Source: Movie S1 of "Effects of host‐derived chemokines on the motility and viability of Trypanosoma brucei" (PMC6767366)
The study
African trypanosomes are extracellular, flagellated parasites that tsetse flies deposit in mammalian skin. The authors image parasites in the skin of living mice, and separately test in culture whether host chemokines affect parasite migration, motility or survival.

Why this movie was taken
It is the intravital part of the study; no chemokine is added. The ear of an anaesthetised Prox1-mOrange reporter mouse was injected intradermally with 1 million bloodstream-form T. b. brucei STIB247 expressing mCherry, then imaged by multiphoton microscopy. Red: parasites. White: lymphatic vessels (Prox1-mOrange). The paper does not say what green is; it may be second-harmonic signal from collagen fibres. Single panel, 57 frames; the printed clock (h:min:s) runs from 0 to about 25 min, so about 27 s per frame if evenly spaced. Scale bar 50 µm.

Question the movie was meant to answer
After injection into the skin, where are the parasites relative to the lymphatic vessels, and how do they move (speed and direction) in the places where they are found?

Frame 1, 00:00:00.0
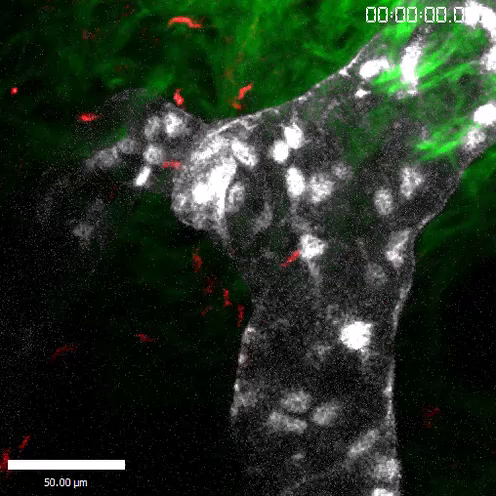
The scene is the dermis of a living mouse ear, where a lymphatic vessel drains interstitial fluid and cells toward the lymph node. Prox1, the transcription factor that maintains lymphatic identity, drives the mOrange reporter in the endothelium. The thin bright margins are therefore vessel wall seen edge-on, and the oval bodies are probably the nuclear regions of endothelial cells in the wall above or below the lumen. The trunk is about 65 µm wide and has a side branch. The dense, bright cluster of endothelium at their junction may be a valve, since valve cells in embryonic mouse lymphatics express much more Prox1 than the rest of the vessel (PMC4926867). The fibrous matrix around and partly over the vessel is probably collagen.

Trypanosoma brucei swims by beating a flagellum attached along its body, and here the mCherry-labelled parasites must work through this matrix. From skin, they can reach blood or lymph. The movie tests where they sit relative to the lymphatic and how they move, with no chemokine added.

At the start, most parasites are scattered in the interstitium as slender or bent bodies pointing in various directions, with several close to the trunk's wall below the junction. One overlaps the trunk beside an endothelial cell and another overlaps the side branch next to the valve-like cluster, but this flattened view cannot say whether they are inside the lumen or above or below it. Motility cannot yet be judged.

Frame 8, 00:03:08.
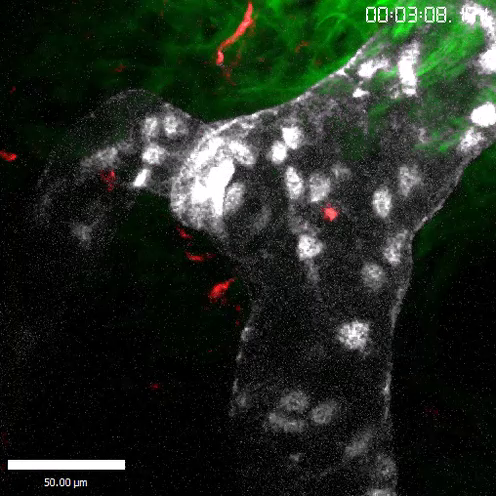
The trypanosomes are alive and motile, and they already differ: some only bend near where they began, while others run for tens of micrometres. The endothelium shifts by less than 1 µm, so tissue drift explains neither. Below the junction, the most persistent mover, if one individual, covers about 46 µm of matrix toward the trunk in under 2 min, with one leg of about 24 µm in 27 s (0.9 µm/s) and a pause, and stops about 13 µm short of the wall. Others nearby change posture in place, and dim bodies at the wall hardly move; those may be trapped, dead or not parasites. In the collagen-like matrix above, two parasites that were separate 27 s earlier probably lie end to end, as a single shape 26 µm long.

A parasite over the trunk is lost for two views, then appears on the other side of the same endothelial cell and skirts it. If it is one individual, it ends about 25 µm from its start (at least 0.13 µm/s), compact and 8-9 µm across, probably coiled or writhing as it was scanned. It was not carried steadily along the trunk.

Another stays over the side branch, winding about 27 µm net away from the valve-like cluster, while one at the branch's outer margin swims about 37 µm away. Depth is unresolved for those overlapping the vessel, so no wall crossing is demonstrated.

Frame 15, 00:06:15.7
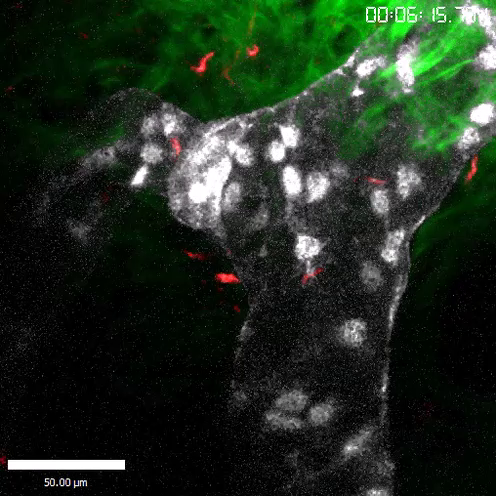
The trypanosomes now show two kinds of movement, confined writhing and directed travel, and one of them crosses the lymphatic's outline. If it is one individual, it appears about 17 µm outside the trunk's near wall, swims at it obliquely, and between 4:55 and 5:22 passes from just outside the wall to about 5 µm inside its outline, a step of about 21 µm (0.8 µm/s). It keeps the same heading over the trunk, covering about 60 µm almost straight in 2 min 14 s (0.45 µm/s). The wall shows no gap or bulge and barely delays it, so travel over or under the vessel fits at least as well as entry.

Over the trunk, the parasite followed earlier lingers by an endothelial cell, heads toward the far wall, then turns back, with a visible path of about 60 µm but only about 24 µm net. These differing, largely crosswise headings suggest self-propulsion rather than transport by lymph flow.

Below the junction, two parasites keep bending and end within about 6 µm of where they started, though one swings about 11 µm away and back; matrix probably confines them. Another, if it is one individual, moves about 30 µm along the side branch toward the valve-like cluster, while a newcomer creeps along the trunk's opposite outer wall.

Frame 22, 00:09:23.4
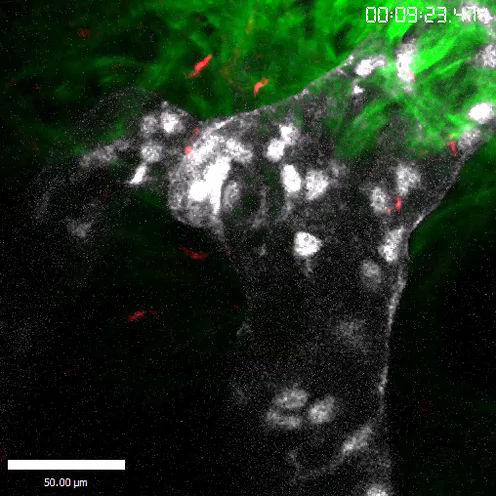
The trypanosomes pass back and forth across the lymphatic's outline without settling, alternating fast runs with stalls. In the matrix above the junction, one parasite, if a single individual, swims about 20 µm to the trunk's wall, then straddles it with its leading tip about 10 µm inside the outline. It is back at the edge 27 s later and then returns to the matrix, while its neighbour keeps flexing in place.

The parasite outside the opposite wall, if it is one throughout, does much the same. Over about 50 s it crosses the outline, lingers inside it, touches the wall again and then swims about 12 µm alongside in 27 s. Neither wall shows a gap or bulge, and such easy back-and-forth fits passage over or under the vessel at least as well as entry.

The parasite that had come from the matrix continues about 30 µm across the trunk in 80 s, then is lost. It probably left the imaged depth, since an endothelial cell lower in the trunk also dims.

Of the two near the wall below the junction, one stays put while the other travels about 37 µm away within roughly 80 s, then stalls. They share the same surroundings, so local gaps in the matrix or turning behaviour probably decide who moves. These mixed headings show no consistent attraction to the lymphatic.

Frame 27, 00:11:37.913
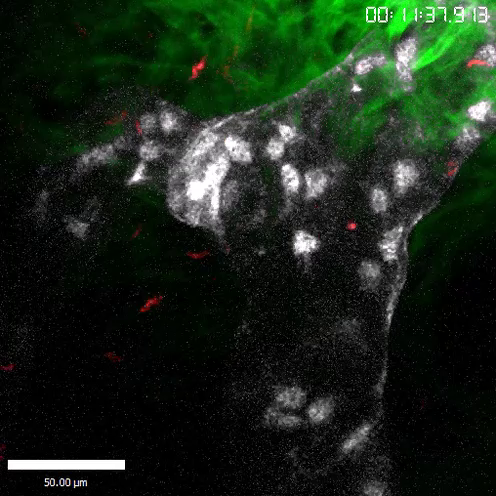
The trypanosomes keep swimming, but persistence of direction, more than speed, sets how far each one gets. If the parasite over the trunk is one individual, it makes steps of 10-13 µm between successive views (about 0.4-0.5 µm/s). It skirts one endothelial cell, reaches a second, then reverses, so a path of at least 55 µm yields only about 22 µm net. The reversal argues for flagellar propulsion over steady lymph flow. Staying within the vessel's outline throughout is compatible with the lumen, but does not prove it.

Fibre-rich matrix does not simply hold parasites back. Where it overlies the trunk, one stretches beside a bright bundle, shifts about 20 µm in 27 s, then stalls; fibres probably form channels as well as barriers. Above the junction, one keeps flexing in place while its neighbour apparently roams.

At the opposite wall, another parasite lingers, moves about 10 µm along it and overlaps its edge without demonstrably crossing. Below the junction, two remain local, still showing no shared heading toward the lymphatic.

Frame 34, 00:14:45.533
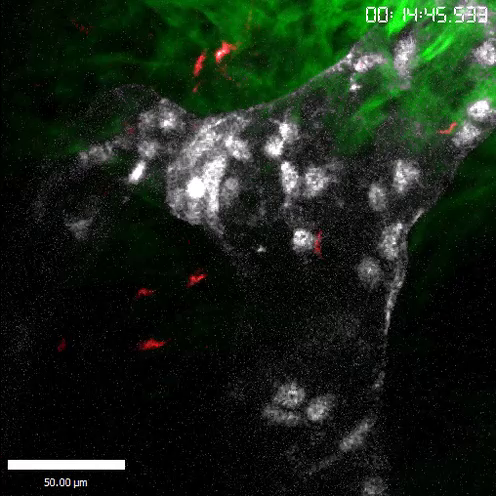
The trypanosomes explore in loops and keep returning to places they have left, so active swimming still yields little net spread. Over the trunk, the parasite, if one individual, touches an endothelial cell, ranges about 20 µm away, then returns to it, with its fastest leg about 16 µm in 27 s (0.6 µm/s). There it pivots nearly in place: a path of about 75 µm nets only about 16 µm. It dims when away, so it probably also changes depth; its side of the wall stays unresolved. In culture, trypanosomes reverse their flagellar beat and swim backward in collagen networks or between closely spaced pillars, which helps them avoid being trapped (PMC3499580), and such reversals could contribute here.

Above the junction, a newcomer comes up against the trunk's wall, then retreats about 20 µm into the matrix within 80 s, while its neighbour keeps flexing in place. By the opposite wall, what is probably one parasite loops inside the trunk's outline, then stalls beside an endothelial cell, still bending. Three below the junction stay local late in the interval. Contact with the lymphatic neither holds parasites reliably nor leads to visible entry.

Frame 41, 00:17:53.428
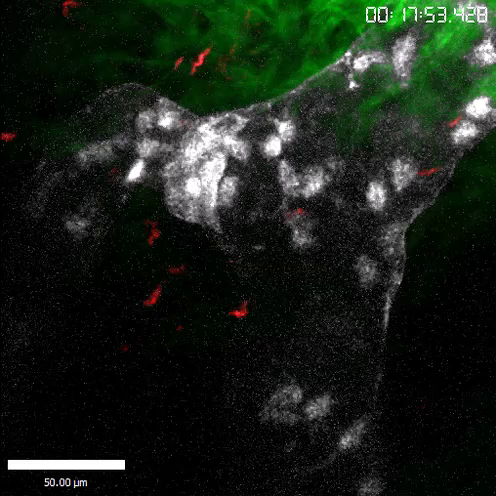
The trypanosomes still mix looping with stalls, but one in the matrix now makes a persistent advance on the trunk. If it is one individual, the lowest of the group below the junction advances about 40 µm toward the trunk in just over 3 min, its last 16 µm in 27 s (0.6 µm/s). It ends about where the trunk's near wall should run, but that margin is too faint to judge contact or entry. Its neighbours take other directions, so chance persistence along a matrix gap explains this as well as attraction would.

Over the trunk, the followed parasite swims about 22 µm in 27 s (0.8 µm/s) to the vessel's edge below the valve-like cluster, pauses, then returns as fast. Its path exceeds 70 µm for about 16 µm net. Fast swimming in both directions suggests little obstruction or net flow there, but endothelial cells also change focus, so brightness remains a weak guide to depth.

Above the junction, one parasite swims about 23 µm farther from the vessel in 80 s and out toward the edge of view. A dimmer one then arrives, overlaps the flexing neighbour for about a minute and separates, while the neighbour itself stays in place.

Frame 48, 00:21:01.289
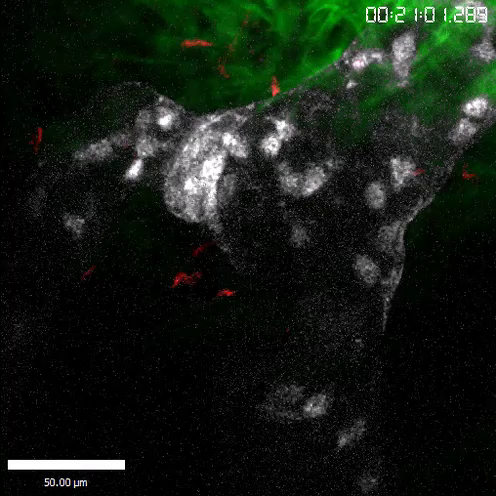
The trypanosomes keep swimming beside the lymphatic, but last interval's persistent run does not continue into a crossing. That parasite bends nearly in place for almost two minutes, then shifts about 10 µm toward the valve-like cluster. If each is one individual, a neighbour winds about 27 µm the same way in 2 min (0.2 µm/s) before slipping back, and a third hugs the matrix just outside the junction throughout. Their gathering could reflect shared gaps in the matrix; with three cells and reversals, it is weak evidence for attraction.

Over the trunk, the followed parasite loops about 45 µm, returns within 3 µm of its starting place, then disappears. The endothelial cell beside it also dims, so loss of focus is likelier than removal by flow.

A newcomer above the junction lies against the trunk's wall, slides about 10 µm along it in 27 s, then pivots end-on, one tip touching. The wall shows no opening, so this is contact or probing, not demonstrated entry.

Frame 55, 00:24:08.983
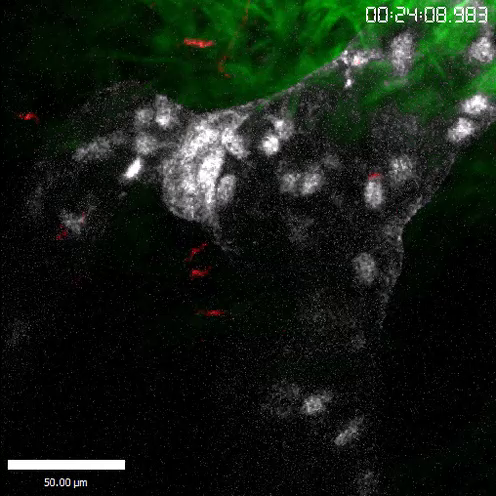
The trypanosomes remain motile to nearly the end of the movie, but the two hints of targeting weaken: wall contact does not last, and the cluster below the junction starts to loosen. The individual touching the trunk's wall, if it is the same one, dims almost out of view, is back at nearly the same spot 54 s after first being seen there in this interval, then appears about 16 µm away in the matrix 27 s later (0.6 µm/s) and keeps going. Its brief dimming probably means a change of depth at the wall, but no wall opening is seen.

Below the junction, two parasites keep bending within a small area, while the third stalls for about two minutes and then moves roughly 10 µm away from the junction.

Over the trunk, near the opposite wall, one parasite lingers beside an endothelial cell for over 2.5 min, then travels about 19 µm to another in 27 s (0.7 µm/s). This abrupt release suggests intermittent trapping or changes in flagellar beating rather than steady lymph flow, though its depth stays unresolved. The long-stationary parasite above the junction still barely moves, probably wedged among fibres.

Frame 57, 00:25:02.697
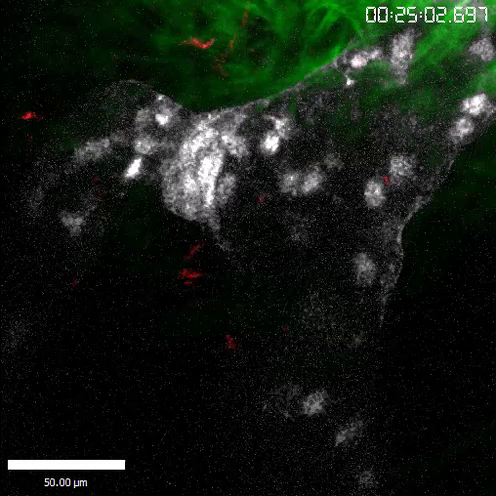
The trypanosomes end the movie still swimming, but without converging on the lymphatic or clearly entering it. Below the junction, the parasite that had begun leaving the cluster moves about 11 µm farther from the junction in 27 s (0.4 µm/s), then slows and dims, probably turning end-on or leaving focus. Its two neighbours mainly turn and bend in place, so the cluster was not advancing together.

Over the trunk, the parasite that travelled between endothelial cells shifts only about 5 µm into the gap between two of them, then stalls. A dim newcomer, if one individual, moves about 8 µm toward the valve-like cluster. These unequal displacements do not suggest shared transport by lymph flow. In the matrix above, one parasite flexes with almost no net travel.

Across 25 min, then, parasites occupy matrix beside the vessel and positions overlapping it, and some pass across its outline, alternating bursts of up to about 0.9 µm/s with stalls and reversals. Their depth, and hence any luminal location, remains unresolved.

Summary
*Trypanosoma brucei* swims with an attached flagellum, and in the dermis its progress depends on both beating and the surrounding matrix. Here parasites move near a Prox1-positive lymphatic trunk, about 65 µm wide, with a side branch and a possible valve at the junction. At 0 min most lie in the interstitium, several near the wall, with one overlapping the trunk and one the side branch. By about 3 min some only bend in place while one has run about 46 µm through matrix toward the trunk. Around 5 min a parasite from the matrix crosses the near wall's outline and, if one individual, continues over the trunk, about 90 µm almost straight in 3.6 min. By 9 min others have straddled or crossed the outline and come back. Until 15 min, parasites over the trunk move in several directions, reverse and revisit endothelial cells, unlike steady carriage by lymph. By about 18 min, one below the junction has advanced about 40 µm toward the trunk, then it stalls. Near 21 min another contacts the wall above the junction; by 24 min it has retreated. Some are still motile at 25 min, and one in the collagen-like matrix flexes almost in place. The lower near wall loses about 90% of its signal while endothelium by the opposite upper wall loses about 40%, so focal drift is likelier than bleaching alone, and parasites lost there may simply be undetected.

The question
The movie answers this partly. Parasites occupy matrix beside the lymphatic, contact its outline and overlap it in projection (0, 6:15, 14:45 and 21:01), and at least three probably cross the outline (about 5:20, 6:40-7:40 and 7:10). One flattened view cannot place the overlapping ones inside the lumen, and no passage through the wall is demonstrated. Between frames, the fastest displacements are similar over the trunk (0.85 µm/s) and in the matrix (0.9 µm/s), and both settings also hold parasites that barely move. Headings are mixed, without consistent movement toward the vessel (14:45 to 25:02). In culture medium, forward swimming reaches about 20 µm/s (PMC3499580), so positions 27 s apart miss most of the path; these are minimum speeds and identities between frames are inferred. Few tracks and unknown depth prevent a firm comparison between compartments.

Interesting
1. Neighbouring parasites in the same matrix differ: one above the junction stays within about 10 µm for over 20 min while others relocate by 20-45 µm. Matrix confinement is likely, since parasites entangled in fibres or embedded in collagen bundles have been seen in fixed mouse dermis (PMC4956260), but differences in flagellar beating or cell-cycle stage are possible. Confidence in the contrast is moderate, since identities are inferred. Faster volumetric imaging with a flagellar label, and matched collagen gels of different pore size, would separate these.

2. Parasites over the trunk pause beside endothelial cells and return to them (6:15, 14:45, and over 2.5 min from 21:01). This could be adhesion, obstruction or chance. Confidence is low, because depth is unknown. Tracking in three dimensions, compared with randomised endothelial positions, would test it.

3. A bright endothelial body near the upper wall carries fixed overlapping signal in the parasite channel, seen repeatedly from about 11 min to the end. Other endothelial bodies of equal brightness lack it, so simple mOrange bleed-through is unlikely. It could be an immobile parasite, engulfed parasite material or autofluorescence. Its start is unknown, because the body is saturated earlier and would hide the signal. Confidence in a biological event is low to moderate. Spectral unmixing, uninfected reporter controls and staining for parasite coat and phagocyte markers would distinguish these.

